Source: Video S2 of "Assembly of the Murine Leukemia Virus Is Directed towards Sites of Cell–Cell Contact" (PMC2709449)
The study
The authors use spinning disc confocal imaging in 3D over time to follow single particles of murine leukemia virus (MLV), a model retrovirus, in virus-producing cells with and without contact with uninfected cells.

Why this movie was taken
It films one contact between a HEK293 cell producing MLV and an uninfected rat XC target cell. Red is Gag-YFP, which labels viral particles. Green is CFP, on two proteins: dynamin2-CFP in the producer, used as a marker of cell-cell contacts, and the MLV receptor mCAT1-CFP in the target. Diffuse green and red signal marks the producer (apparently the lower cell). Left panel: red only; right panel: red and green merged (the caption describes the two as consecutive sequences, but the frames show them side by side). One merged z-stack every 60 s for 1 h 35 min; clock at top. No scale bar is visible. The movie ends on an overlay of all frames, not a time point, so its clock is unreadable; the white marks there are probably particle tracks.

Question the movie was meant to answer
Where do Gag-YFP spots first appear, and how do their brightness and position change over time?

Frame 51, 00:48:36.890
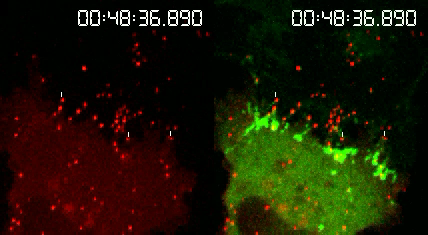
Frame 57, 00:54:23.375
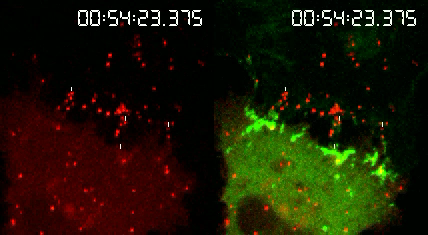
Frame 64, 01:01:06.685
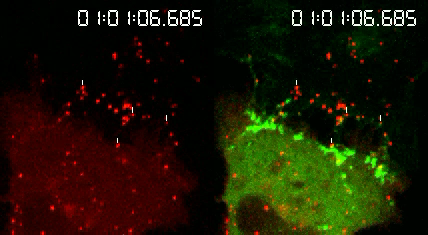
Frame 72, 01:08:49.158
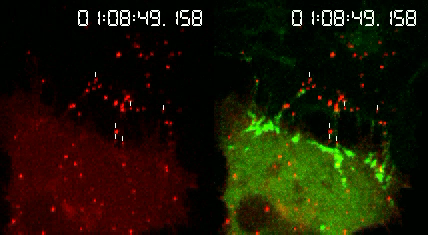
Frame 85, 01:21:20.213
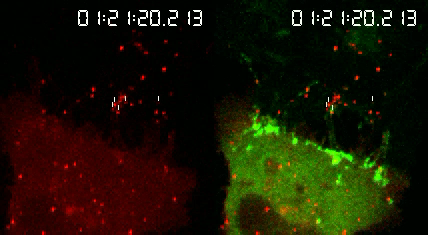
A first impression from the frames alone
One small edge launches particles in succession and stops as the bridge stretches and thins. Seen: after an earlier marked particle leaves at about 48-50 min, three more marked spots arise within a short stretch of the same edge, at about 56, 69 and 69-71 min. They travel along or beside the same bridge and slow at the same clump. No distinct successor appears afterwards, although the patch's CFP remains and diffuse Gag does not fall. Inference: the base of a bridge may be a local assembly platform, perhaps where Env is held by receptor, and it may need close apposition or tension within a certain range. Whether the same nanoscale site is reused or neighbouring sites fire in turn is unresolved.

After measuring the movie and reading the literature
One contact patch makes virus repeatedly, then stops
One bright patch between two cells made 13 marked virus particles over about an hour and then no more were marked, but whether stretching of its bridge caused the stop was not tested, and the paper already plots these births.

The cause of the stop is untested: nothing in these films varies bridge length or tension, and my automatic counter missed two known births at frame 69, so it cannot prove silence.

What is seen is simple. In the main movie particle C leaves the central edge, then three more births are marked at frames 57, 68 and 69 within about 5 pixels, and all three travel up the central bridge to the same clump. Video S3, a longer film of the same contact, carries the authors' crosses on every birth they found. I recovered 52, matching 44 plus 8 in Table S1. Thirteen are in the central patch, from frame 14 to 69, so the succession is the tail of a longer series. Nineteen lie in the left patch, to frame 76, and six in the right, to frame 36. No central cross appears in the last 88 frames, against a longest earlier gap of 17, and sampled views agree.

Is the stop local? The evidence is split. By the marks, births end everywhere by frame 76, and outside the contact by frame 61, though only eight events fall there. In Video S4 tracked births wane while the target still lies beside the producer. Against this, the tracker reports births after frame 80 inside and outside the contact, and by eye the right edge shows unmarked candidates at frames 87-90 and 99-104, beside a long bridge. They may be new or refocused particles.

Diffuse Gag rises and central CFP stays near 60% of its early level, so neither alone explains the stop. Particle spots dim by about half, which could hide faint births. Contact area is lower at frame 76 than early on, with fluctuation.

The best account is the paper's own: receptor-rich contact patches attract assembly, and transmission ends with down-regulation and separation (Phase IV, Fig 12, in COS-1 cells). Cell-wide decline and a local stretch-dependent stop remain open.

Reuse of one nanoscale site cannot be claimed: starts scatter by about 5 pixels without drift correction, and in HIV-1 such reuse was seen once in several hundred events. Close pairs of births exceed CFP-weighted placement (98 against 60, p=0.003), but nearest-neighbour distance does not, and this is one contact.

The paper plots these births (Figs 4, 6 and 7A, Video S3, Table S1). In the parts I read it does not discuss single patches. Figs 8-11 and some supplements were not opened. Interest is low.

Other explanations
1. Cell-wide decline or loss of detection, about 22%. For: the last of 8 non-contact crosses is frame 61 and the last of all 52 is frame 76, while spots dim by about half; S4 wanes with the target still beside the producer and no long bridges. Against: diffuse Gag rises in this cell (it falls late in S7, 43 to 22); tracked non-contact births continue to about frame 100 (19 in frames 81-100, unreliable); right-edge candidates.
2. Local stop set by stretch or lost apposition at each bridge, about 15%. For: the central stop follows bridge elongation; patches end at different frames; the right edge may go on after the centre stops. Against: right candidates lie beside a bridge that is itself long; marked right births end at frame 36, before marked stretching; non-contact marks end as well; S4 wanes with no visible gap (merged stacks cannot prove apposition).
3. One nanoscale site reused, about 3%. Start scatter about 5 px SD, no drift correction; in HIV-1 seen once in several hundred events.
About 5% left for other causes.

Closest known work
PMC2709449 (source, passages and figures opened): same births plotted; phase model of assembly, transmission and down-regulation. It does not, in what I read, analyse single patches. PMC2766258, Ivanchenko et al. 2009 (passages opened): HIV-1; several particles from one site once in several hundred events, similar reports cited for RSV and MLV. Differs: single-bud sites, not contact patches. PMC3399408 (abstract only): background. Left as new: only per-patch timing and possible extra clustering, in one contact.

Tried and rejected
Falling diffuse Gag: rejected here, it rises. Loss of the central CFP patch: not enough, it persists. Automatic birth count as an independent census: rejected, because it missed the two central births at frame 69 and gave many unmarked births (48 rising contact and 104 non-contact against 44 and 8 marked). Its late central hits (110, 138, 145) showed no launch in sampled views. Left candidate at frame 91 appears in the gap, not at the edge. Crosses in S4-S7: none found. Pixel-size estimate failed for memory. My earlier claim that the stop was shown to be cell-wide is withdrawn: marks favour it, tracker and right-edge candidates speak against it.

